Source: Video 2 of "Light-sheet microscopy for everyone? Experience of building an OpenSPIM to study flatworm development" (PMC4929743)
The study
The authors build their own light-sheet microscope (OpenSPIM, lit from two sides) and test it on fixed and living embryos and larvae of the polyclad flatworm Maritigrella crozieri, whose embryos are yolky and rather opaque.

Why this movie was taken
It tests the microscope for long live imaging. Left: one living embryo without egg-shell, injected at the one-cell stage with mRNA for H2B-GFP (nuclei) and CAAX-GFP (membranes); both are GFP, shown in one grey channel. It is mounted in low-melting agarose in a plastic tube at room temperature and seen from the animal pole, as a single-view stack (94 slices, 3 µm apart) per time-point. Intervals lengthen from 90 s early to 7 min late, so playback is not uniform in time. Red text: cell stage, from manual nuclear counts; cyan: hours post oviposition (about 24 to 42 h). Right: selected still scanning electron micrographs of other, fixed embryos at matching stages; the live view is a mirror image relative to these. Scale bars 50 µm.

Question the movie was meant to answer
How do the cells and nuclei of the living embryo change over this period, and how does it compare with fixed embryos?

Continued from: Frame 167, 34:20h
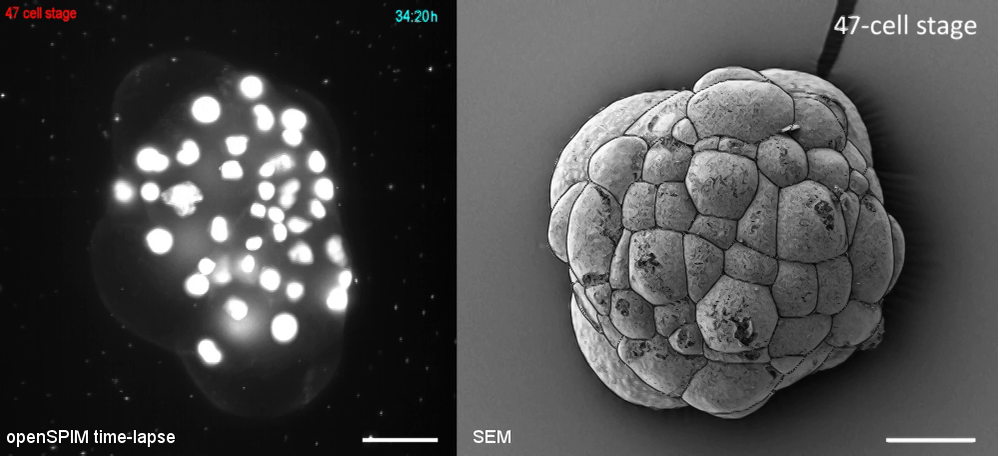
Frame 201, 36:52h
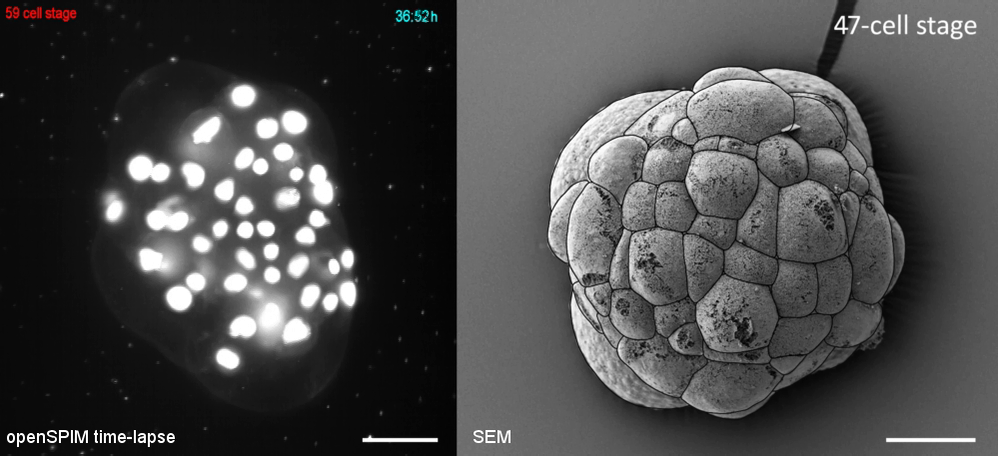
The embryo goes on dividing cell by cell, then slows: the label rises from 47 to 55 by 35:22 h, reaches 59 by 36:25 h and holds. The ragged peripheral mass was condensing chromatin, not just overlap. It stays ragged until at least 34:47 h, then gives two compact H2B-marked masses about 13 µm apart by 35:09 h. Ragged for over half an hour, this cell may have needed longer to condense and align its chromosomes. The small nuclei around the pole instead stay smooth and mostly round, consistent with interphase after their recent divisions.

By 36:52 h, three of the large, long-resting outer nuclei lose their round shape. One is a jagged bar inside a faint, sharply rounded halo, probably its mitotic cell filled with H2B-GFP released at nuclear-envelope breakdown; the other two turn angular, suggesting earlier condensation. These cells were therefore slow-cycling rather than arrested. Their close timing suggests equivalent cells of different quadrants, though lineage is unproven.

Beneath the cap margin a broad, blurred patch of H2B signal brightens from about 34:20 to 35:22 h. It probably comes from a large nucleus in one of the yolk-rich cells, rising or filling with H2B-GFP. The unchanged 47-cell SEM cannot test this.

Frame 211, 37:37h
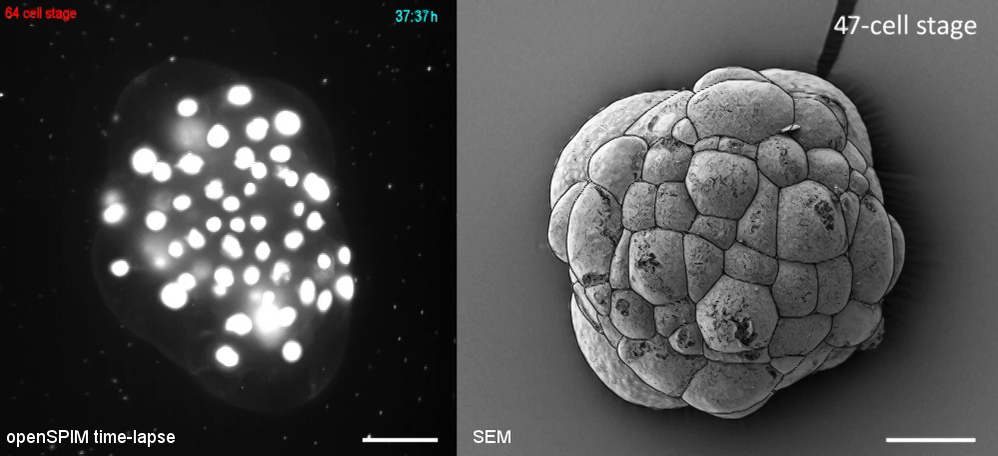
The embryo leaves its pause as the three large outer cells divide one after another, confirming that they were slow-cycling rather than arrested. Each H2B-marked mass becomes a bar, then splits at 37:05, 37:10 and 37:23 h. The masses part roughly perpendicular to their bars, one toward the animal pole and one outward. This shared, roughly radial axis and close timing support equivalent cells of different quadrants. In the first pair, daughter nuclei round up and the inner one enlarges by 37:37 h, consistent with nuclear re-formation. The sharp halo of that cell is gone after division, but a soft blur beside it persists and brightens, so the blur is probably a separate, deeper nucleus.

A smaller cell nearer the pole stays ragged until at least 37:05 h, narrows and splits by 37:28 h; its sisters are about 35 µm apart by 37:37 h. These four account for the label rising from 59 to 63; the 64th is unclear. Two other nuclei turn jagged, probably the next entrants, so 64 cells are not a synchronous sixth round. Cytokinesis is not resolved.

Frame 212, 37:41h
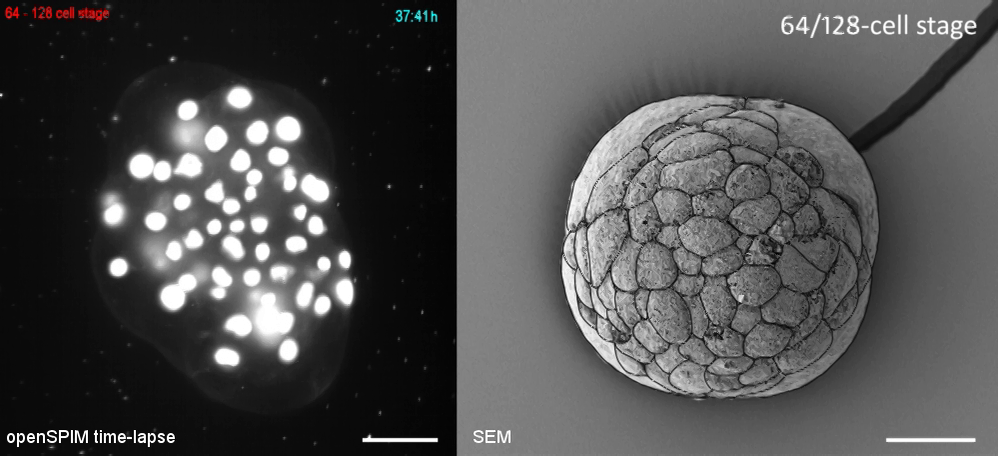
The live embryo barely changes in these four minutes. No H2B-marked mass clearly separates into two, and the recent daughters stay apart. A few nuclei remain jagged or angular, consistent with condensing chromatin, so the staggered entry into mitosis probably continues. The label's move to a 64–128 range therefore marks a counting limit and a broad developmental window, not a sudden burst of division.

The new fixed embryo, in that range, shows where many such divisions lead: numerous small micromeres form a tightly fitted, overlapping sheet over smooth, still-exposed yolk-rich cells at the rim, which at this stage are the large fourth quartet [PMC2876153]. Compared with the 47-cell embryo, cells are smaller, and those at the margin are flattened and elongated along it, as expected of a sheet spreading during epiboly, although oblique viewing exaggerates this. Small cells still lie among larger domed ones near the pole, suggesting unequal divisions leave a lasting size pattern. The live outline is longer and more lobed than this rounded embryo, perhaps from tilt or from developing without its shell.

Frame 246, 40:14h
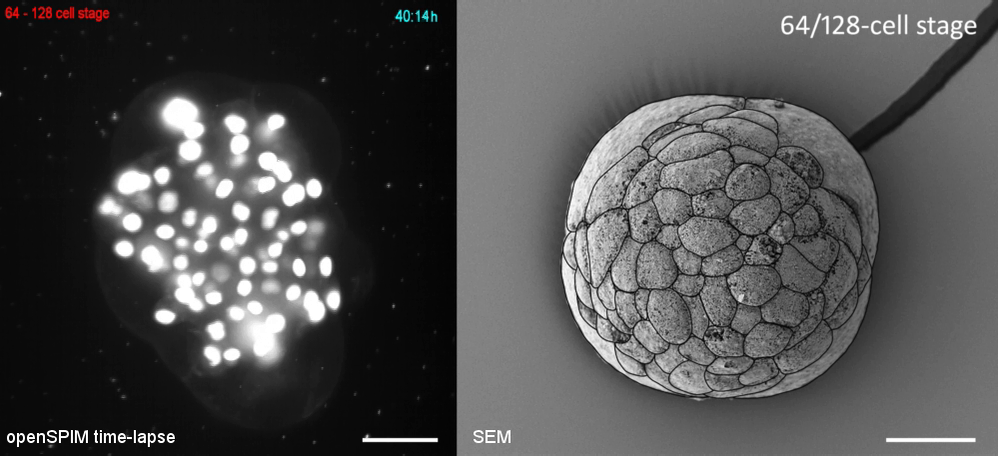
The embryo keeps adding cells one by one, now including large outer cells that had long rested. One large, round outer nucleus stays intact to 39:24 h, becomes a bar by 39:47 h and is two H2B-marked masses by 40:14 h; another goes from angular at 38:57 h to a pair by 39:24 h. Slow cycling therefore persists in the outer cells, perhaps set by inherited cytoplasm. Separable nuclei rise from roughly 50 to 65 and many become smaller, consistent with cleavage without growth.

At one margin a broad nucleus comes into view: a soft blur at 37:41 h brightens steadily and by about 39:30 h is a bright mass roughly 20 µm across, about twice the usual size. It does not divide. It probably belongs to one of the large yolk-rich fourth-quartet cells and is rising toward the animal surface, since 4a–4c are reported not to divide [PMC6588950]; continued H2B-GFP import could add to its brightness.

More dim nuclei also lie between bright ones, consistent with the irregular double layer of micromeres reported at this stage [PMC2876153], though tilt or uneven reporter could mimic it. The nuclei still form a cap, with no clear advance over the yolk-rich cells, whose faint CAAX-marked outlines bulge at one flank from about 39:29 h. The unchanged SEM adds no test.

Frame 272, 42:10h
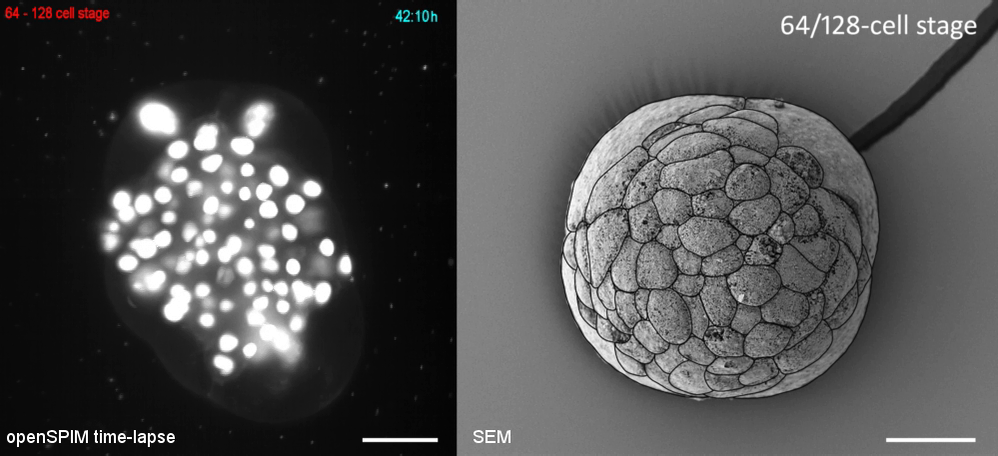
The embryo keeps dividing asynchronously, with its yolk-rich cells still largely uncovered when the movie ends. At 41:12 h several nuclei show granular H2B signal, probably chromosomes condensing in prophase, though fragmentation in dying cells could look similar. One near the pole is replaced by compact nuclei by 41:30 h, favouring mitosis. At one edge a ragged mass resolves into two about 10 µm apart by 41:30 h. Small nuclei, some about 7 µm across, now sit among larger ones, matching the mixed cell sizes in the fixed embryo and consistent with unequal division.

The very large nucleus at one margin stays round and undivided, about 20 µm across. A second broad, mottled one emerges from blur near it between 40:54 and 41:30 h and has not split by the end. Others remain broad and dim beneath the cap. They probably belong to the fourth-quartet cells, which hold the yolk in this species, since nuclear size often scales with cytoplasm. Only 4d is reported to divide among these four, as gastrulation begins [PMC2876153, PMC6588950], so the mottling could be its chromatin condensing; overlapping nuclei or blur could look the same. The nuclear cap barely widens, so the live embryo adds cells without demonstrating epiboly.

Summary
The embryo partitions its yolky egg by spiral cleavage, multiplying cells without evident growth. Four similar blastomeres at 23:54 h bud the first micromeres toward the animal pole at 24:19–25:04 h. Chromatin separates before CAAX-marked membranes enclose the daughters, then nuclei re-form and enlarge. Daughter masses sit clockwise at third cleavage (mirror-corrected), anticlockwise at the fourth (about 26:34–26:52 h) and clockwise again around the pole at the fifth (about 28:57–29:37 h), as expected if spindle tilt alternates.

These rounds come roughly two hours apart, in staggered groups. One macromere bulges and retracts at 28:48–29:15 h. Broad, blurred nuclei fade beneath the cap at about 30:04–30:49 h, and the embryo lengthens and ripples at 31:07–31:52 h, probably as the macromeres prepare and form the fourth quartet out of sight. From about 31:07 h, cells enter the sixth round individually: the label reads 34 at 31:52 h, 47 at 34:20 h, 59 at 36:52 h and 64–128 from 37:41 h. Polar cells divide at 32:50–34:20 h, while some large outer cells wait until 37:05–40:14 h. By 42:10 h, small crowded nuclei form a cap, but the yolk-rich cells remain largely uncovered, so epiboly is not demonstrated.

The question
The movie answers partly. It clearly shows repeated chromatin condensation, separation and nuclear re-formation, and cells going from four to more than 64, with staggered, then individual, timing. The 24:19–25:04, 26:34–26:52 and 31:07–31:52 h frames show this best.

Geometry agrees with fixed embryos at eight cells (25:04–25:33 h) and in the sixteen-cell spiral (26:52 h), and a clockwise third cleavage is reported for this species [PMC6588950]. Fixed embryos of 15, 18 and 33 cells in the paper's other movie suggest that staggered division is not peculiar to this specimen. Later SEM shows mixed cell sizes and a spreading sheet; the live nuclei support mixed sizes but not spreading. The vegetal side is not seen, and faint membranes and overlap hide late boundaries, lineage and exact counts. The sample was probably re-positioned at 25:36 h. Different embryos and one shell-free specimen prevent a test of normality.

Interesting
First, the two quadrants leading third cleavage (24:30 versus 24:48 h) also lead the fourth. They may inherit a cell-cycle offset, perhaps from unequal cytoplasm. I am fairly sure of the timing in this embryo, unsure of the cause. Tracking more embryos from the two-cell stage, then isolating blastomeres or transferring cytoplasm, would test it.

Second, three large outer cells rest for hours, then divide at 37:05–37:23 h along roughly radial axes. They could be equivalent cells of different quadrants sharing a lineage-set clock. Timing is clear, equivalence a guess. Photoconverting single cells and adding a cell-cycle reporter would test it.

Third, broad nuclei fade from the cap margin near 30:30 h, and unusually large ones appear at the margin later, one from about 38 h and a mottled one by 41:30 h. Macromere nuclei are known to move to the vegetal pole and there form large, yolky fourth-quartet cells [PMC6588950], so these may be the same lineage going down and its nuclei coming back; the mottled one could be 4d entering mitosis. The fading and reappearance are clear, the link a guess. Multi-view imaging that follows these nuclei through the vegetal side would test it.

